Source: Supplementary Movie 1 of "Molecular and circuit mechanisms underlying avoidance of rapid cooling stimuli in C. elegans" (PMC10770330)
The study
The authors change the temperature of an agar plate with a Peltier device, within the worm's physiological range, and ask how freely moving worms behave at different cooling rates and which neurons and circuits are involved.

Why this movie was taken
It shows one wild-type day 1 adult, grown at 20.5 °C, given the slow cooling rate (0.4 °C/s, from 20.5 to about 15 °C). The stimulus is given while the worm crawls forward. Behaviour is scored as forward, pause, reversal or turn. It is a single stereomicroscope view in grey, with no fluorescent marker. The inset plots plate temperature against time: steady at first, cooling from about 3 s to about 17.5 s, then steady again. Yellow text gives the current cooling rate, red text the authors' behaviour label. The dashed cyan outline marks an area labelled "Bubble atomizing", a change the authors attribute to the cooling; it is not the worm. The printed clock runs from 0 to about 23 s. No scale bar is given.

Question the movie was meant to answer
How does a forward-crawling worm move before, during and after slow cooling, and does its locomotion change?

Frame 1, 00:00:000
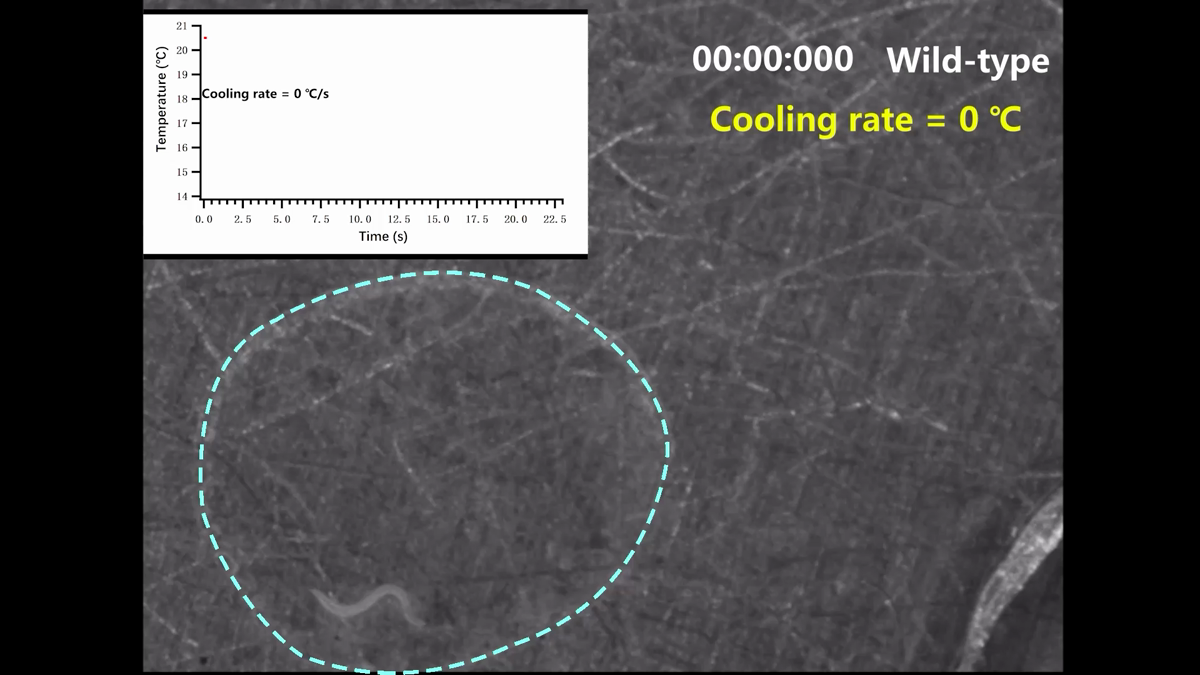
The system is a single adult *C. elegans*, an ectotherm about a millimetre long whose body follows the agar temperature almost at once. It crawls on its side: B-type motor neurons excite body-wall muscle on one side while GABAergic neurons relax the opposite side, and proprioceptive coupling helps pass each bend from head to tail. Known command circuits bias this machinery, with AVB and PVC promoting forward movement and AVA, AVD and AVE driving reversal through A-type motor neurons. Thermosensory neurons such as AFD, which stores a memory of cultivation temperature, feed into these circuits.

The experiment asks whether slow cooling shifts the worm between forward movement, pause, reversal and turn. A change could come from sensory neurons detecting the falling temperature, or from cold directly slowing neurons and muscle; behaviour alone may not separate these.

At this moment the worm is at its growth temperature, 20.5 °C, with no cooling, so this is its baseline. Its body holds a smooth S-shaped wave of alternating bends, the posture of an animal with coordinated dorsal and ventral muscle, neither coiled nor limp. The protocol says it is crawling forward, but one still frame cannot show direction or speed, and I cannot confidently tell head from tail.

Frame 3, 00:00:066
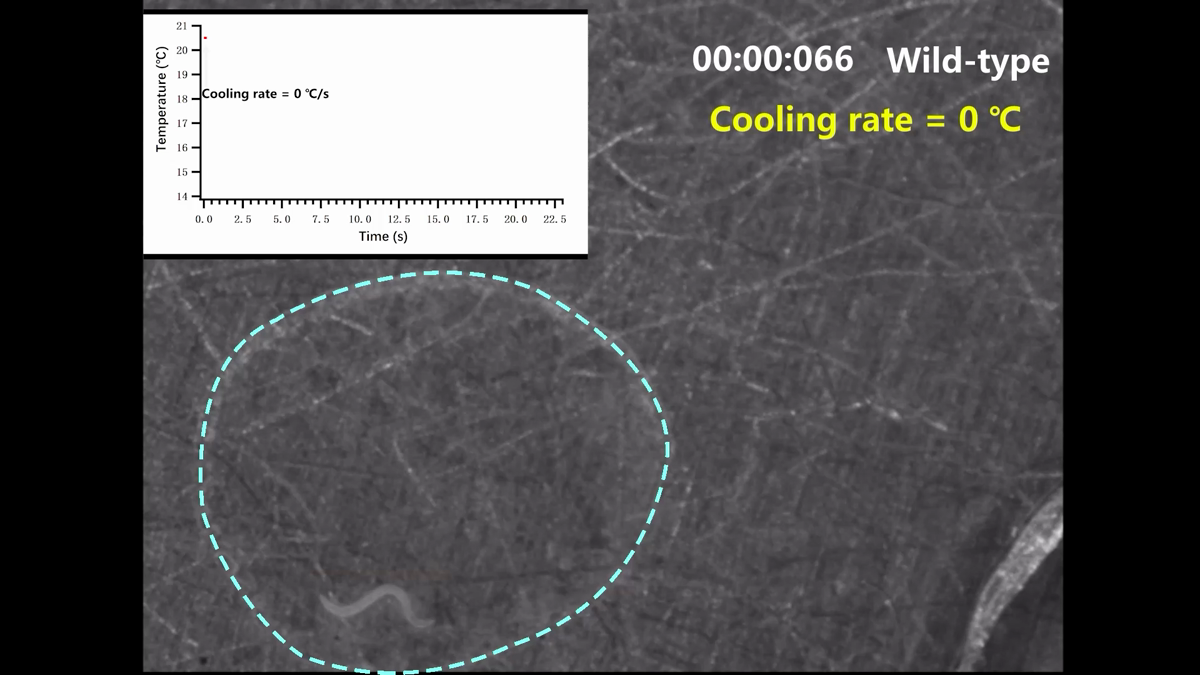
The worm is crawling along its own sinuous path toward one end while still at its growth temperature. Between the frames its trailing tip withdraws along the curve it occupied and its leading end extends and begins a new bend, while the main bends stay almost fixed on the agar. Muscle contraction is therefore travelling backward along the body about as fast as the body advances, so little thrust is lost to slip.

If this is the forward run the protocol describes, the leading end is the head, which settles my earlier uncertainty provisionally. The AVB/B-type motor system is then probably dominant, with head motor circuits starting the new bend, though no neural activity is visible here.

The shift is roughly 5–10% of body length, implausibly fast for ordinary crawling over 66 ms, so I would not calculate speed from this clock step. With no cooling yet, this is baseline locomotion.

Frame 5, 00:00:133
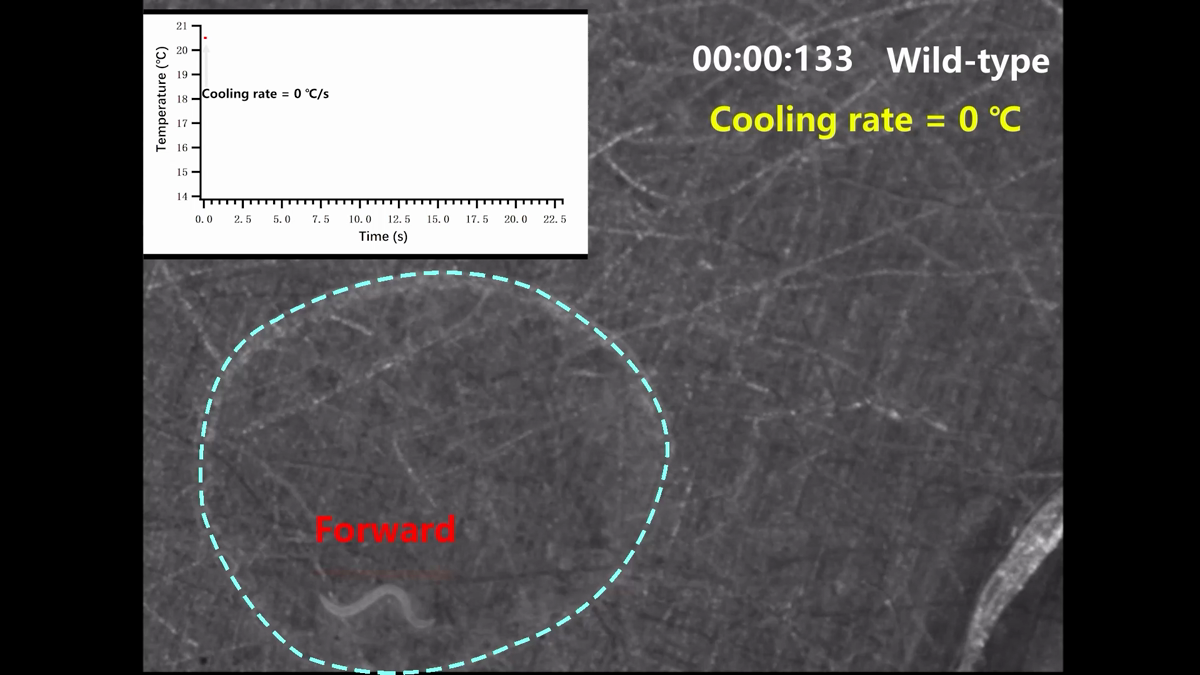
The worm's movement cannot be judged over this clock step, because the display is still holding the previous camera picture; the picture renews only about every 0.27 s. The unchanged S-shaped posture is therefore neither a pause nor evidence about muscle tone, and the larger shift in the previous step is the ordinary crawl of about a quarter of a second arriving at once, roughly 8% of body length, or near 0.3 body lengths per second.

That pace is ordinary for an adult on agar, which in other work typically crawls at about 0.1–0.3 mm/s, so forward drive probably continues. The authors now score the worm as "Forward". This supports the earlier reading that the advancing end is the head, although the label is their judgement from the longer sequence. The plate is still at 20.5 °C with no cooling, so this remains baseline.

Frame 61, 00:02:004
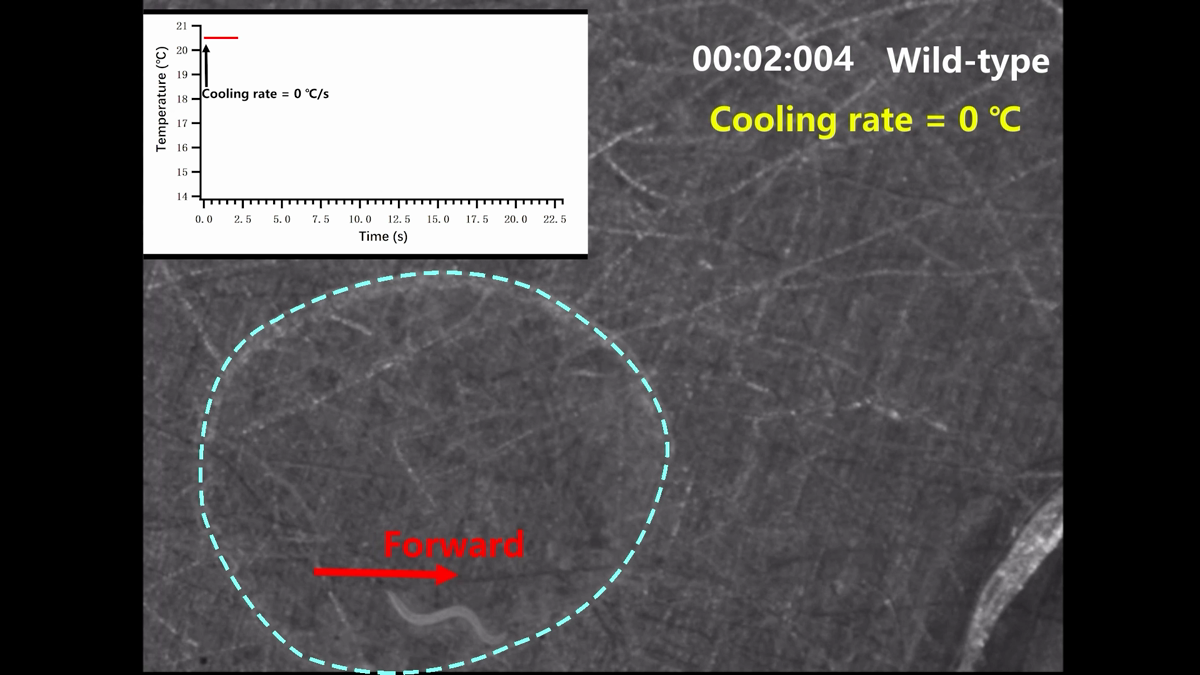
The worm is in a sustained forward run at its growth temperature, and direction can now be read from movement as well as from the label. Over about 1.9 s it advances by roughly half a body length without a visible stop or reversal. The leading end swings to one side, then the other, laying down new bends. Its former position is now occupied by a mid-body bend, while the tail has slid up to where a mid-body crest had been.

Bends thus stay nearly fixed on the agar as the body threads through them, meaning the contraction wave runs tailward along the body with little slip. Head motor circuits probably start each bend, with B-type motor neurons and proprioceptive coupling passing it back.

If this adult is about 1 mm long, its speed is near 0.25 mm/s, within the usual crawling range and more reliable than the earlier single-step displacement. The temperature trace remains flat, so this is the pre-cooling reference for any later change in speed or wave propagation.

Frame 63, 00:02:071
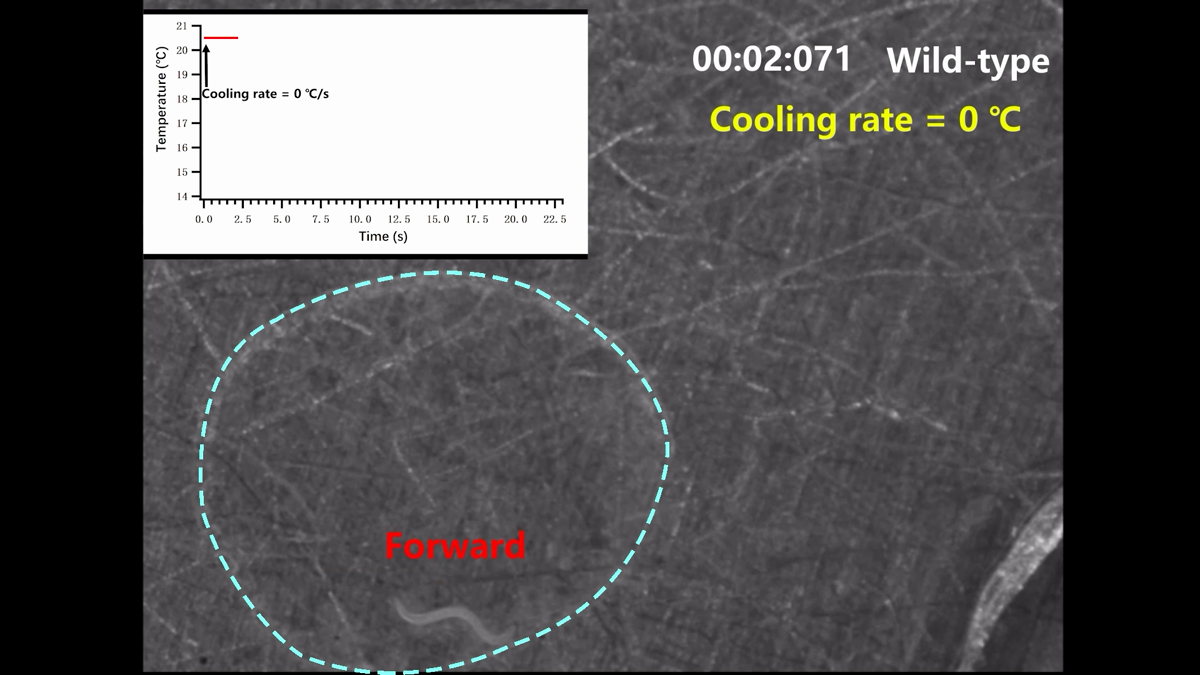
The worm continues its forward run at 20.5 °C, with head and tail advancing together and no sign of a pause or reversal. The tail tip draws in by roughly 8% of body length along the curve behind the last bend, while the mid-body bends stay almost where they were. At the front, the faint head slides forward out of the newest trough and its tip begins to tilt toward the opposite side, so the next head bend is probably starting. This is what a tailward-travelling contraction wave should produce: bends hold against the agar while the body is drawn through them, and the tail follows passively or with its own late contraction.

The camera picture renews only about every 0.27 s, so this shift is the progress of about a quarter of a second rather than of 67 ms. It corresponds to about 0.3 body lengths per second, the same pace as the preceding 1.9 s, and not an acceleration. Cooling has not begun, so nothing here can be a thermal response.

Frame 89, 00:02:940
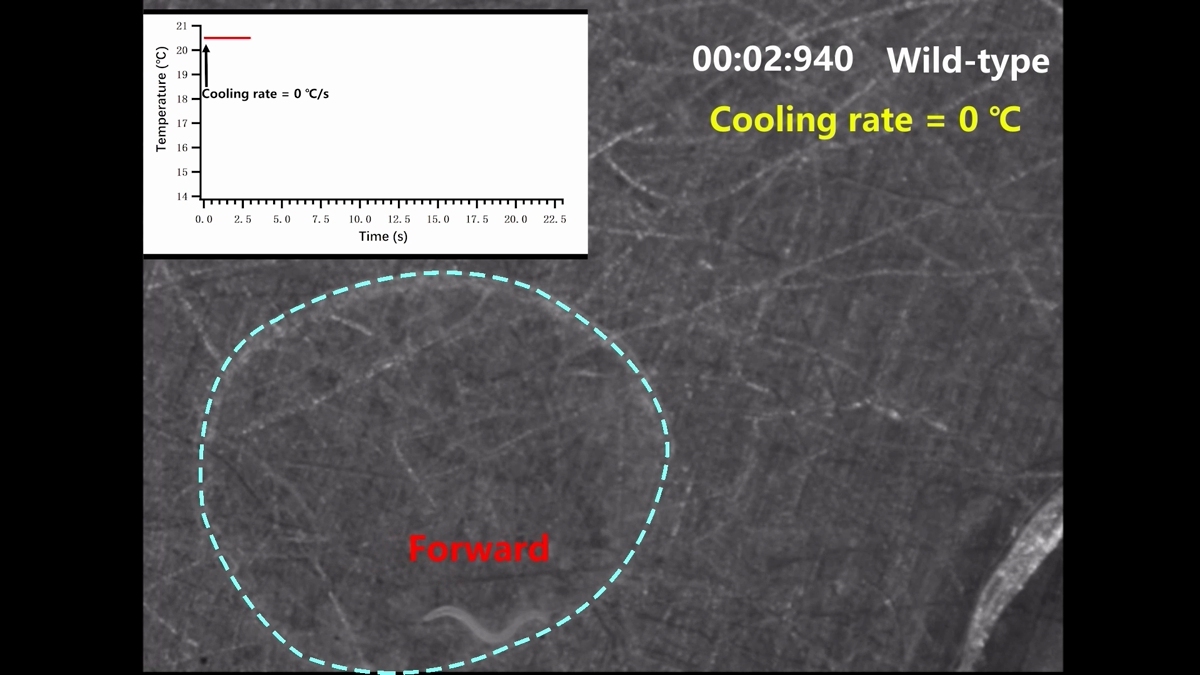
The worm keeps running forward at 20.5 °C, right up to the expected start of cooling. Its tail slides through the hollow behind the last crest. That crest stays almost fixed on the agar while the body threads through it, so a bend that lay near mid-body is now close to the tail. Ahead of it, the head has risen out of the trough and begun to bend over toward the opposite side, so the former head bend is now a trough further back and another alternation is under way. Head motor circuits are probably still starting bends, and B-type motor neurons with proprioceptive coupling still passing them back.

The tail covers roughly a quarter of a body length in 0.87 s, about 0.3 mm/s for a 1 mm adult, matching the earlier pace. The head took nearly 2 s between its last two swings to the same side. Any later slowing should be judged against this active run, about 0.3 body lengths per second with a cycle near 2 s.

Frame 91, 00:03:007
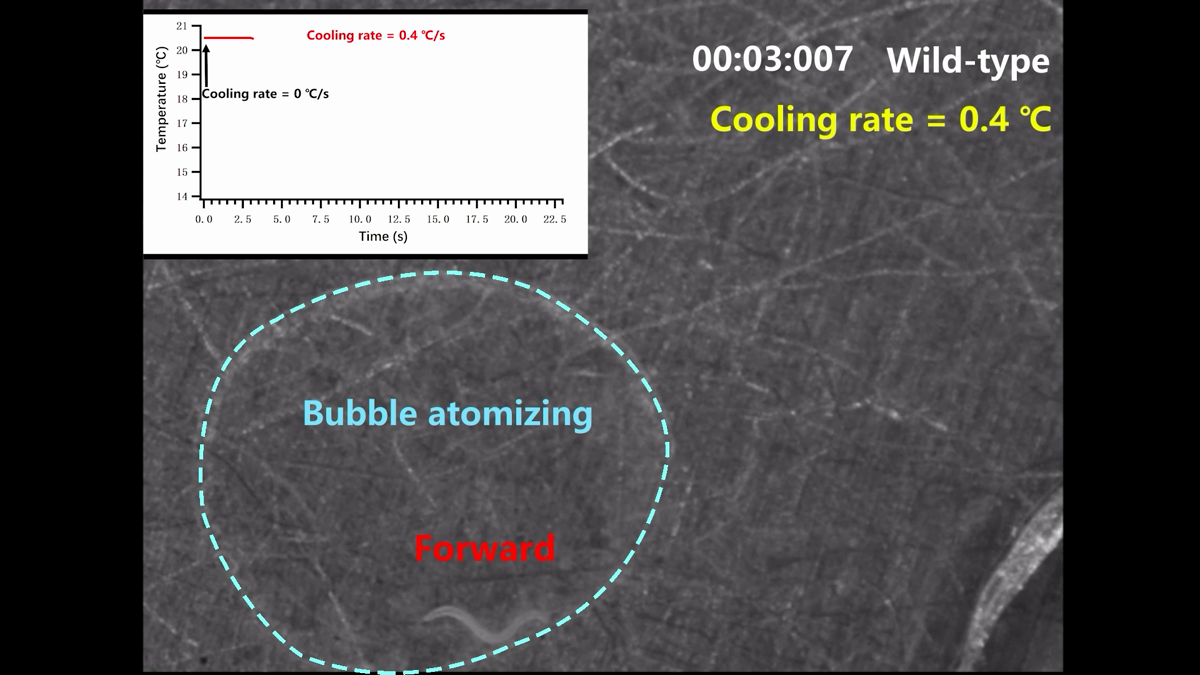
Cooling has just begun, and no response by the worm can be judged yet. The display still holds the camera picture from just before onset, with tail, crest and mid-body trough all in place, and the authors still score it as "Forward". This frame marks stimulus onset only.

At 0.4 °C/s, the plate can have cooled by only about 0.03 °C since the previous frame, and the temperature trace has barely begun to dip. So small a drop should hardly slow muscle or synapses directly. Thermosensory neurons are a better candidate for any early response: in other work, AFD resolves changes of a few hundredths of a degree or less, and its cGMP falls on cooling in a way that depends on past cultivation temperature (PMC9725164). Whether AFD or another cold-sensitive cell is responding here cannot be seen. A behavioural change within the next second or so would favour sensing, while gradual slowing over several degrees would leave direct cold effects open.

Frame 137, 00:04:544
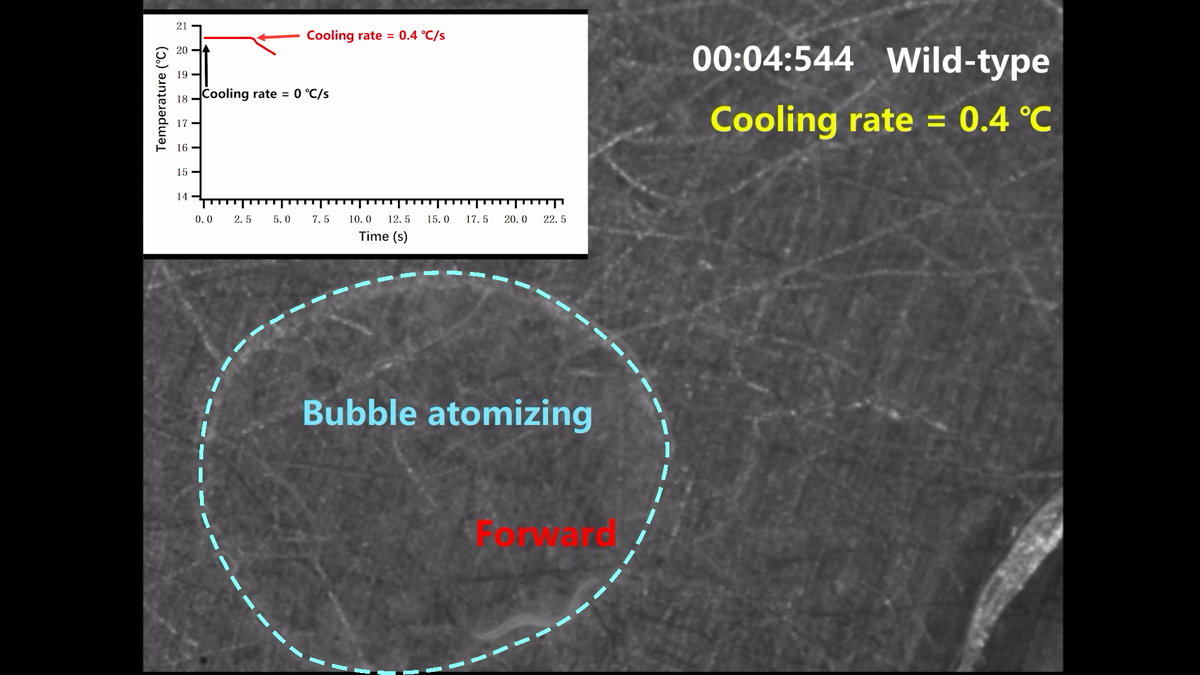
The worm keeps crawling forward at its baseline pace through the first 1.5 s of cooling, with no reversal or sharp turn, so the forward motor program has withstood a drop of about 0.6–0.7 °C, to roughly 19.8 °C. Its tail passes over the crest it was entering, crosses the next trough and starts toward the crest beyond, following the track laid by the rest of the body. The head, faint but visible, rises steeply to one side and then begins to bend over the other way. Bend initiation and tailward propagation are therefore both continuing with little slip.

The tail covers close to half a body length, about 0.3 mm/s for a 1 mm adult, which equals or slightly exceeds the pre-cooling pace, with no slowing in the second half. Direct cooling of muscle and synapses by this little should cost only 5–8% of speed if Q10 is 2–3, too little to resolve here.

Thermosensory neurons may already register the cooling; if so, their output has not yet switched command-circuit state toward reversal.

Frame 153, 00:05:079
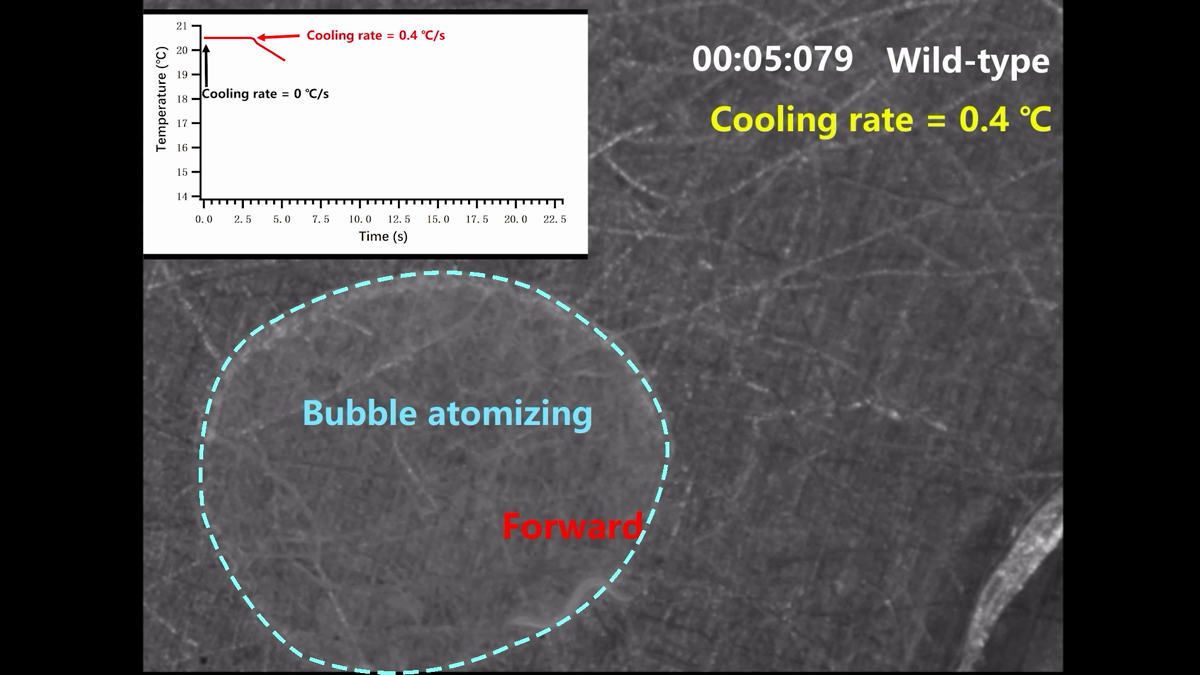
The worm keeps running forward as the plate cools to about 19.6 °C, roughly 0.9 °C below its growth temperature. Its head bends over from the crest it had just formed and points down toward the opposite side, so a new head bend is being laid while the tail slides over the rear crest toward the next trough. There is no visible stop or backward step, and the bends hold their place, so bend initiation and low-slip tailward propagation continue together.

The tail advances about a quarter of a body length in 0.53 s. With a picture renewed only about every 0.27 s this rate is coarse, roughly 0.3–0.5 mm/s for a 1 mm adult, but it is at least as fast as baseline. The increasing haze over this area lowers the worm's contrast without hiding its head.

About 2 s of cooling has therefore not visibly displaced the forward state. Thermosensory input may be present but too weak to recruit the AVA-led reversal circuit, or forward drive may outweigh it; this view cannot distinguish these. Direct cold effects on muscle should still be small.

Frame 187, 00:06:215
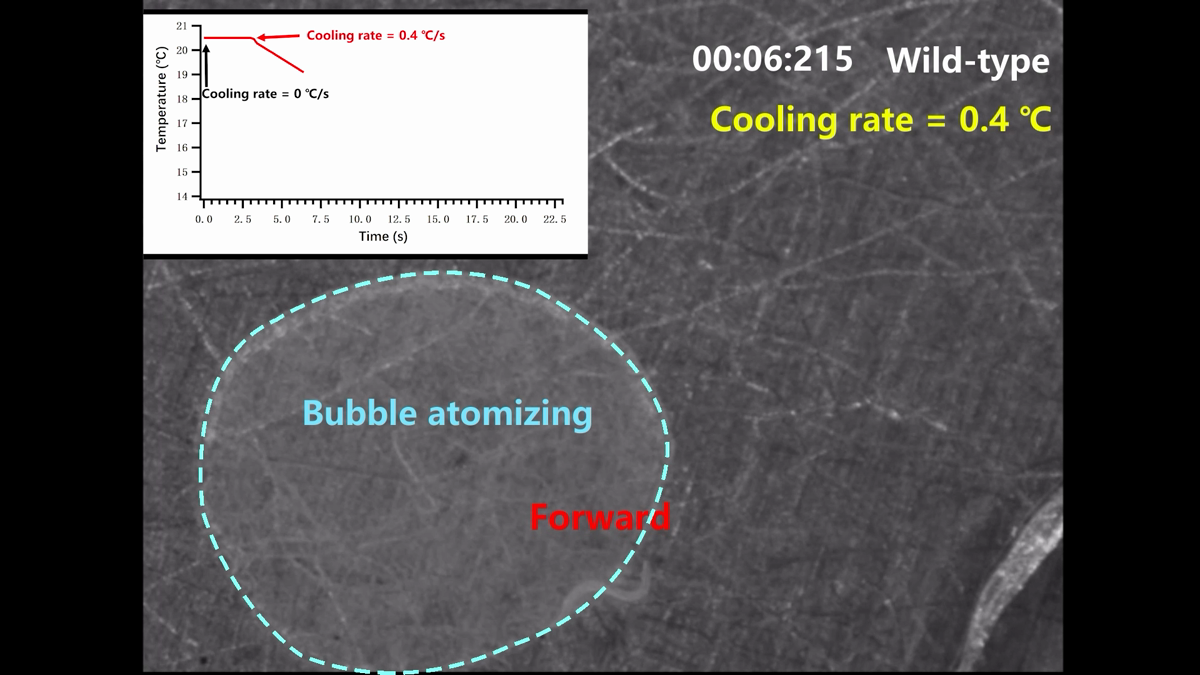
The worm is still running forward about 3 s into cooling, at roughly 19.1 °C, and its head completes another alternation. The leading end, which had pointed down, curves back and swings steeply toward the opposite side, leaving a clear trough behind it, while the tail is drawn up toward the last crest and that crest stays nearly fixed. Bend initiation and tailward propagation are therefore both still working, probably through head motor circuits and B-type motor neurons.

The tail advances roughly a third of a body length or a little more in 1.14 s, about 0.3 mm/s for a 1 mm adult. Its faint tip makes this rough, but there is no sign of slowing. At a Q10 of 2–3, a 1.4 °C drop should cost about 10–15% of speed, below what I can resolve.

The front bend is deep, but the head does not fold back toward the body. I read it as an undulation, possibly with some steering, rather than a committed turn. The forward command state probably still dominates.

